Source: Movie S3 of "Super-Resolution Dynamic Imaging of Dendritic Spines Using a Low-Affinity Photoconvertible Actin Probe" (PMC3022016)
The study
The authors use live photoactivated localization microscopy (PALM) to follow the actin cytoskeleton of dendritic spines in cultured rat hippocampal neurons, at rest and under drug treatment.

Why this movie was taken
It shows a large dendritic segment of a mature neuron (28 days in vitro) before and during bath application of 10 µM AMPA, a glutamate receptor agonist that stays in the bath once added; a text label in the frames marks the treatment. The medium contains TTX, at 35°C. The neuron expresses ABP-tdEosFP, a photoconvertible probe that binds F-actin reversibly. Single panel, black-red-yellow-white display: the image is built from the positions of single probe molecules, brighter where more were detected. Mainly probe bound to F-actin is detected. Each movie frame pools 2000 camera frames of 25 ms (50 s) in a sliding window advanced by 2.5 s, so changes are smoothed in time. The small print at lower left appears to give the camera-frame range. Field of view 35 × 16 µm.

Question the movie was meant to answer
Does the actin signal in dendritic spines and dendrites change after AMPA is added, and if so how, where and when?

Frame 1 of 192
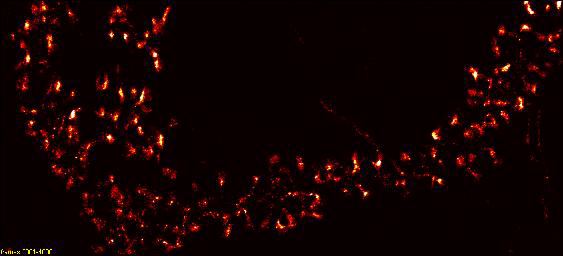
This mature hippocampal neuron keeps most of its stable, dense F-actin in dendritic spines, the small protrusions that receive most of its excitatory synapses. In spines generally, filaments polymerise and disassemble continuously, and that turnover sets spine shape and helps anchor glutamate receptors at the synapse. ABP-tdEosFP binds filaments weakly and exchanges on and off, so a spot's brightness reports how much probe was found bound there over 50 s, as well as how many molecules were photoconverted.

With TTX blocking sodium-channel action potentials, the network is largely silenced. Bath AMPA will bypass presynaptic release and open AMPA receptors directly, depolarising the dendrite and probably raising its calcium, which can drive actin assembly or disassembly. The test is whether spine actin persists, disperses or moves into the shaft.

No treatment label is visible, so this is the resting state. Actin is concentrated in many separate submicron clusters along the curving dendritic segments, some compact and others elongated, as expected for spine heads and necks seen from different angles. The weaker, patchy signal between them probably includes shaft actin, and a faint thin process leaving the dendrite may be a filopodium or a crossing axon. One pooled image cannot show turnover.

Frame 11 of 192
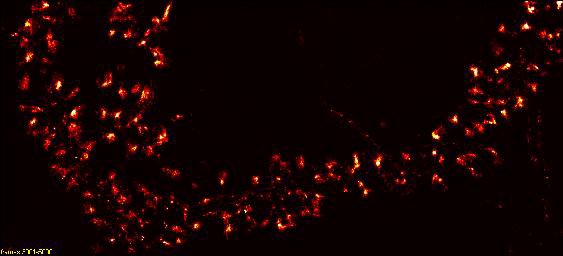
Still untreated, the neuron is remodelling the actin inside individual spines while keeping the spines themselves in place, which is the baseline against which AMPA must be judged. Nearly every cluster persists at its site over these 25 s, but many change outline. In the left dendritic region, a narrow, dense streak broadens and dims, while neighbouring clusters become rounder or more diffuse. Along the lower dendrite, a curved cluster loses much of its hook shape and faint strands appear along the presumed shaft.

Such changes are probably local filament assembly, disassembly and rearrangement, together with slight spine motility. They need no action potentials, since TTX is present. Chance sampling of probe molecules could also alter outlines, and half the detections are shared between these two windows, so the true change may be faster than it looks. The thin process also persists. Brightening and dimming are scattered, with no shared direction that would suggest a dendrite-wide signal.

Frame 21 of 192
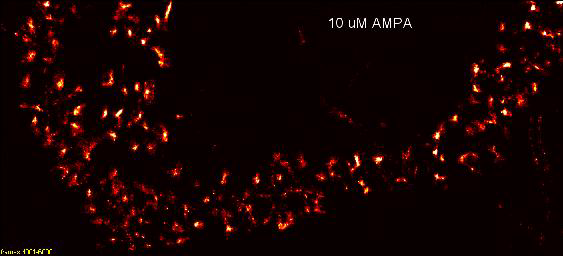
AMPA treatment is now marked, but the neuron still holds its actin in the same spines, with no visible loss or mass movement into the shaft. Remodelling inside spines continues. In the left dendritic region, two neighbouring clusters become narrower and denser, several others tighten, and the haze between some of them thins. Along the right lower dendrite, one cluster resolves into an arc, probably filaments arranged around a spine head. The faint shaft strands of the lower dendrite fade, and the thin process is reduced mainly to a short patch.

Some of this tightening was visible before the label appeared, but that does not make it baseline. This 50 s window is the first to share no detections with the opening one. If the drug arrived as it began, the last few unlabelled windows already contained mostly drug time; if it arrived later, this frame is still partly or wholly untreated. Baseline turnover and uneven molecule sampling remain possible. AMPA receptors open within milliseconds, but actin responds through slower downstream signalling, probably involving calcium. Sustained compaction or brightening across many spines would be stronger evidence.

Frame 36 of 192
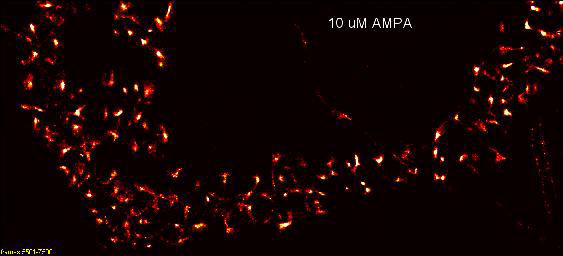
Many spines are now gathering their actin into smaller, denser cores, most strongly around the left bend and in the lower dendrite. Over 37.5 s the area of densest signal grows by about 70% at the bend and 45% in the lower dendrite, but only slightly along the right branch and not toward the upper left, although halos thin there too. On the lower right, the arc I took for a spine head collapses to a compact spot. The spines keep their positions, and narrow strands become clearer in the lower dendrite, so actin is not simply dispersing. One slender cluster and a U-shaped one dim.

AMPA-receptor depolarisation and calcium entry may be stabilising core filaments and removing peripheral ones. In other work, AMPA receptor stimulation blocks spine motility (PMC4300402), and stiller actin would also look sharper in a 50 s pool. However, spines of an untreated neuron in the same study also brighten by about a quarter over their first 85 s. The whole field here had also drifted by about 0.1 µm before the label and has now nearly stopped, and clusters sharpen more along that direction than across it. Only part of the consolidation can therefore be a drug response.

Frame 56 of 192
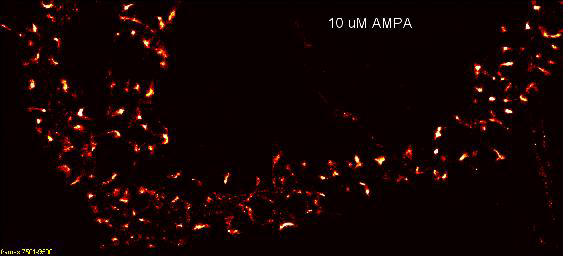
Spines are holding their actin in dense local cores under AMPA, with consolidation now levelling off at the left bend and still growing along the right branch. The two 50 s windows no longer share detections, so clusters found at the same sites in both show that spine actin persists in place. In the left dendritic region, a broad, hazy cluster steadily condenses into a bright wedge, while another resolves into a comma with a thin tail, perhaps a spine head and neck. The U-shaped cluster breaks down to a small remnant, so some spines appear to lose actin or probe binding.

Along the right branch the area of dense signal rises by about 15%, whereas strands in the lower dendrite become dimmer and finer, some now lined up along the presumed shaft. No obvious flow links shaft loss to spine gain. AMPA-driven calcium may be favouring stable core filaments over dynamic peripheral ones, but this remains a guess, because an untreated neuron's spines also concentrate their signal slowly over minutes. The paired lines and thin process have dimmed again, which argues against better focus as the cause of the sharpening; sparser probe sampling could still exaggerate it.

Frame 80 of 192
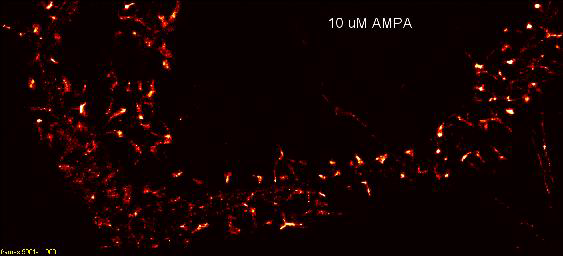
Spines along one stretch of the left dendrite, down to its bend, are now losing their dense actin cores, a reversal of the earlier consolidation. At the bend, where consolidation had been strongest, the area of dense signal falls by about 70% over 60 s, most of it before the last 20 s: several compact clusters dim or fragment, while weak, grainy probe signal fills the spaces between them. The response is graded. The same measure falls by about 40% toward the upper left and by 20-30% in the lower dendrite and right branch, where most spines stay compact. Beside the failing stretch, some spines keep bright cores, one elongating into a comet shape, and in the lower dendrite a curved cluster branches into a Y.

Prolonged AMPA may have raised calcium enough at the bend to sever or unbundle filaments, perhaps through calcineurin and cofilin. Released actin could reassemble as sparse shaft filaments, but no transfer from spine to shaft is traceable, and the total probe signal at the bend falls too. The bend moves by less than 0.1 µm relative to the rest, too little to smear its clusters away; swelling or a local tilt in focus remains possible. Core stabilisation cannot describe a lasting response here.

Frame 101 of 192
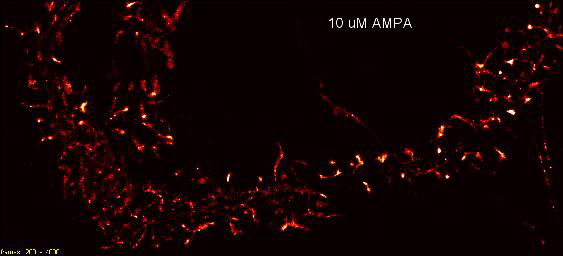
The neuron is now carrying much of the actin around the left dendritic bend as a fine, shaft-filling network rather than dense spine clusters. Over about 50 s the weak probe signal gradually becomes a mesh of thin, crossing strands, while the total signal at the bend stays nearly level, so this looks more like reorganisation of what remained than a net gain of shaft actin. These windows share no detections, so the change is sustained. Core loss meanwhile spreads toward the upper left, where dense signal drops by about 40% and several clusters blur, while others persist, including the bright wedge, now more curved.

A comparable state is known: bath NMDA strips F-actin from hippocampal spines and builds filaments in the shaft within minutes, and this needs calcium entry and sodium-chloride-driven swelling (PMC9558009). AMPA may reach the same pathway through depolarisation, but no actin is seen crossing from spine to shaft here. Sharp spines beside the mesh make a simple focus shift less likely. Most right-branch spines keep compact cores, though a few loosen. Spines of an untreated neuron in the same study keep their cores over similar times and form no such mesh. On the lower dendrite, a slender protrusion forms a more continuous actin strand, perhaps a filopodium or elongated spine.

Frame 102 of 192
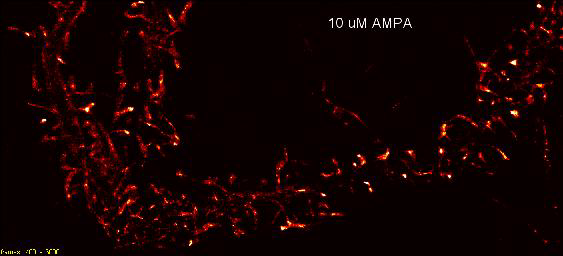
Across a break in the recording, the neuron keeps its actin layout but shows longer, more continuous strands around the left dendritic bend, many running along the dendrite. The frame counter steps from one 2000-frame block straight to the next, so these windows share no detections. Most sites match about as well as in any two non-overlapping windows; only the bend differs clearly more. Everything has shifted the same way, about 0.15 µm on the right branch and 0.3 µm toward the upper left. The counter cannot exclude a longer pause, so this is not a sudden response.

The grainy mesh now resolves into distinct strands, and the lower dendrite gains a nearly continuous line along its presumed shaft. Total probe signal rises by about a fifth at the bend without new dense cores, but not on the right branch. A general change in probe conversion would have brightened both, so shaft filaments may have accumulated or bundled here; local refocusing could also reveal them, and the mesh may have been partly blurred.

Actin has not left all spines. Beside the bend, several keep bright heads with thin tails, probably necks, and the bright wedge is now forked. Right-branch spines mostly stay compact, so the regional difference survives the gap.

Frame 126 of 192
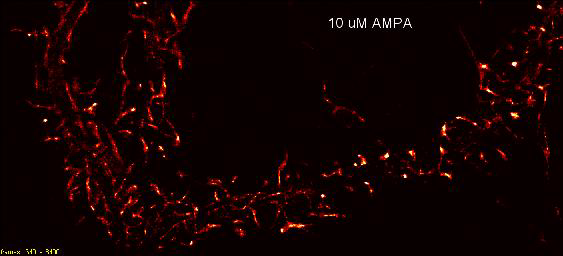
The neuron is holding the left dendrite's actin in an elongated, filamentous state, and its strands become more sharply aligned while most remaining spine cores persist. These windows, about 60 s apart, share no detections, yet many strands recur at the same sites. They are therefore probably lasting bundles rather than chance alignments of probe.

The change is gradual. The haze between strands thins, and longer, narrower lines emerge toward the upper left, some running along the dendrite. Core loss beside the bend is selective: one head-and-tail spine loses about 40% of its head's brightness and keeps a slender arc, while its larger neighbour and the forked wedge dim only a little. In the spine that changes, filaments may be unbundling in the head while those along the neck persist, consistent with continued AMPA-driven calcium signalling, though fewer probe detections could also thin the signal.

The line along the lower dendrite's presumed shaft also persists and brightens in places, so filament alignment is not confined to the bend. Right-branch spines mostly stay compact and gain little alignment, which argues against a uniform loss of probe or a uniform change in focus.

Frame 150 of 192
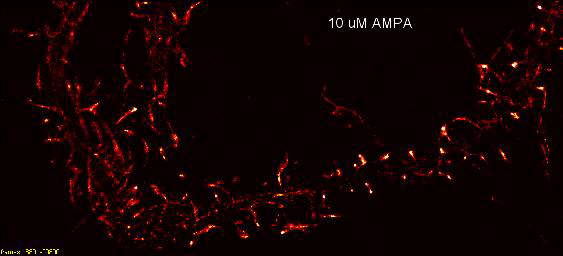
The left dendrite is losing more short, dense spine clusters while its long bundles mostly remain, some curving along the shaft at the bend. Over these 60 s the number of bright spots at the bend falls by about half, and total probe signal also declines, so actin is not visibly being transferred into the bundles. One strand brightens midway and then fades, so the bundles are probably still exchanging filaments or probe. Below the bend and toward the upper left, distinct strands give way to grainy signal.

Spine heads do not share one fate. Beside the bend, one slender spine keeps its bright head throughout and straightens into a rod with a tapering tail, with only a brief dip in brightness, and the forked wedge persists, though dimmer. Such spines can evidently hold dense filaments for minutes under AMPA. Right-branch spines mostly keep compact cores, but their peaks dim by roughly a tenth.

Fine processes become clearer, including a second straight one at the right branch and a more continuous one above the lower dendrite. These may be filopodia growing or filling with actin, but better focus or sampling could also reveal existing processes.

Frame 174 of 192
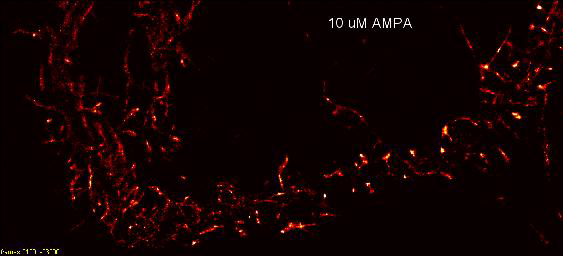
The left dendrite is keeping its long actin bundles while spines beside the bend lose more of their dense actin. The straightened slender spine holds its bright head for the first 15 s or so, then its tip and tail fade and fragment, losing about a third of their signal by the end of these 60 s. A neighbouring head also dims, mostly in the last 10-20 s, and the forked wedge remains but with a weaker peak. Under continued AMPA, disassembly or unbundling probably now outpaces assembly even in heads that had lasted this long.

The bundles are not static either: one along the outer edge of the bend brightens midway and stays bright, while actin lower in the bend becomes grainier.

Spine cores on the right branch also weaken, with peaks about 15% lower and several thinning or splitting, a decline similar to that toward the upper left. The loss is therefore no longer clearly confined to the left dendrite, although shared probe depletion could contribute. On the right branch the second straight process brightens steadily, consistent with a filopodium gaining filaments, although its path was already faintly visible and probe sampling could contribute.

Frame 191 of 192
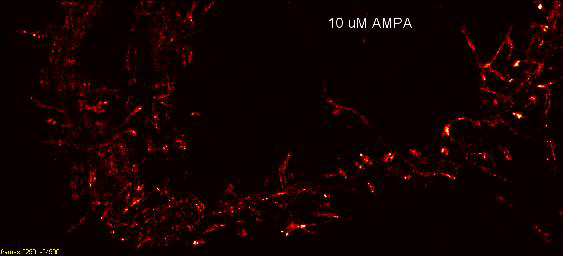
The left dendrite is displaced sideways late in this interval, and its actin bundles blur into grainy signal as it moves, without any return of dense cores. The strands along the bend stay distinct for about the first 20 s. Over the last 20 s the outer-edge bundle, a compact spine spot and the slender protrusion on the lower dendrite each appear as two copies side by side, about 0.2-0.3 µm apart, because the pooled window contains the structure before and after the move. Most of the apparent break-up is therefore motion, and it cannot be read as severing of the bundles.

The move continues a slower trend: since the break in recording, the upper-left arm has crept about 0.25 µm farther than the right branch, in the same direction, toward the inside of the dendrite's curve. A common drift accounts for the rest. Swelling or contraction under AMPA could pull the arm, but so could loose attachment of the culture. The lower shaft's line, running nearly along the motion, looks more continuous.

The forked wedge and a slender spine persist, dimmer. Right-branch spines stay in place but look looser and weaker, while its straight processes strengthen. No spine recovery in AMPA is visible.

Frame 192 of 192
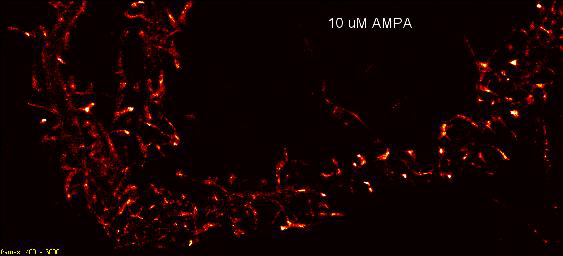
This frame shows the neuron as it was just after the earlier break, not a later state. It is an exact repeat of that first post-break image, with the same counter, so the bright heads with thin tails beside the left bend, the strong forked wedge and the near-continuous lower shaft line are not recovery of spine actin. Actin turnover could not in any case restore all this in 2.5 s.

The repeat is still useful as a comparison with the frame before it. Across about 223 s of continuous recording in AMPA, the heads beside the bend lose most of their dense actin, the wedge dims strongly, and right-branch cores fall to about half their brightness, while the straight processes there strengthen. Part of this fading reflects the sideways motion in the last window and probably fewer probe detections.

The continuous sequence still supports a gradual loss of dense spine actin that starts at the left bend and later includes the right branch. An untreated neuron in the same study keeps its spine cores for over 10 min, which supports a drug effect, but AMPA's route, probably through calcium-driven filament disassembly, remains an inference.

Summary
Dendritic spines hold dense F-actin that turns over continuously, and ABP-tdEosFP reports it through reversible binding. At rest (frames 1-11, first 25 s), this neuron kept actin in many discrete spine clusters whose outlines changed while their sites held. The AMPA label is present from frame 21 (50 s). By frames 36-56 (about 88-138 s), many clusters had become denser, most at the left bend, though slowing drift and baseline behaviour explain part of this. Spine cores at the bend were then lost (about 70% of dense area by frame 80, about 198 s), leaving a fine mesh by frame 101 (250 s). A break follows; the counter continues with the next block of camera frames, but the real pause is unknown. Afterwards, aligned strands dominated the left dendrite for about 3 min. Right-branch spines kept cores longer but also dimmed, to about 70% of their post-break brightness by frame 174. A sideways displacement of the left dendrite blurs the end (frames 185-191). Calcium-driven severing or unbundling could explain the loss, but calcium was not measured. Frame 192 exactly repeats frame 102 and adds nothing.

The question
Yes, the actin signal changes after AMPA. Left-bend spines lose dense clusters by frame 80, the signal there becomes mesh (frame 101) and then elongated strands (frames 102-174), and core loss spreads to the upper left and later the right branch. From frame 46 to 100 (135 s), about 55% of tracked left and bend cores and 76% of right-branch cores kept at least half their brightness, against 93% over the same span in an untreated neuron of this study, which formed no mesh. The core loss is therefore stronger evidence of a drug effect than the early compaction, since untreated spines also brighten. The comparison is with one other neuron imaged in a smaller field. Onset is blurred by 50 s pooling, because windows just before the label may already contain drug time. Actin was not seen moving from spines into the shaft, and total signal fell.

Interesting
1. Spine actin loss starts at the left bend, where early consolidation was strongest, and reaches the right branch later and more weakly. Local receptor density, calcium handling or spine maturity may set the delay; focal depth and probe depletion could contribute. I am fairly confident of the order, less of its cause. Test: calcium imaging with three-dimensional PALM, comparing branches before and after AMPA and vehicle.

2. Long strands appear where spine cores were lost, most clearly in frames 126-150. This resembles the shaft filaments that bath NMDA induces in hippocampal neurons while spines lose F-actin, which need calcium entry and are driven by the formin INF2 (PMC9558009). Whether AMPA uses that pathway is a guess; older filaments newly revealed are also possible. Test: NMDA-receptor and calcium-channel blockers, INF2 knockdown, and tracking of actin photoconverted in single spines.

3. The upper-left arm creeps toward the inside of the dendrite's curve, about 0.25 µm farther than the right branch before the break and again after it, ending in a sideways step. Swelling or contraction could cause it, or loose attachment. I am confident of the relative movement, not of its origin. Test: a membrane marker and substrate beads during AMPA and vehicle.

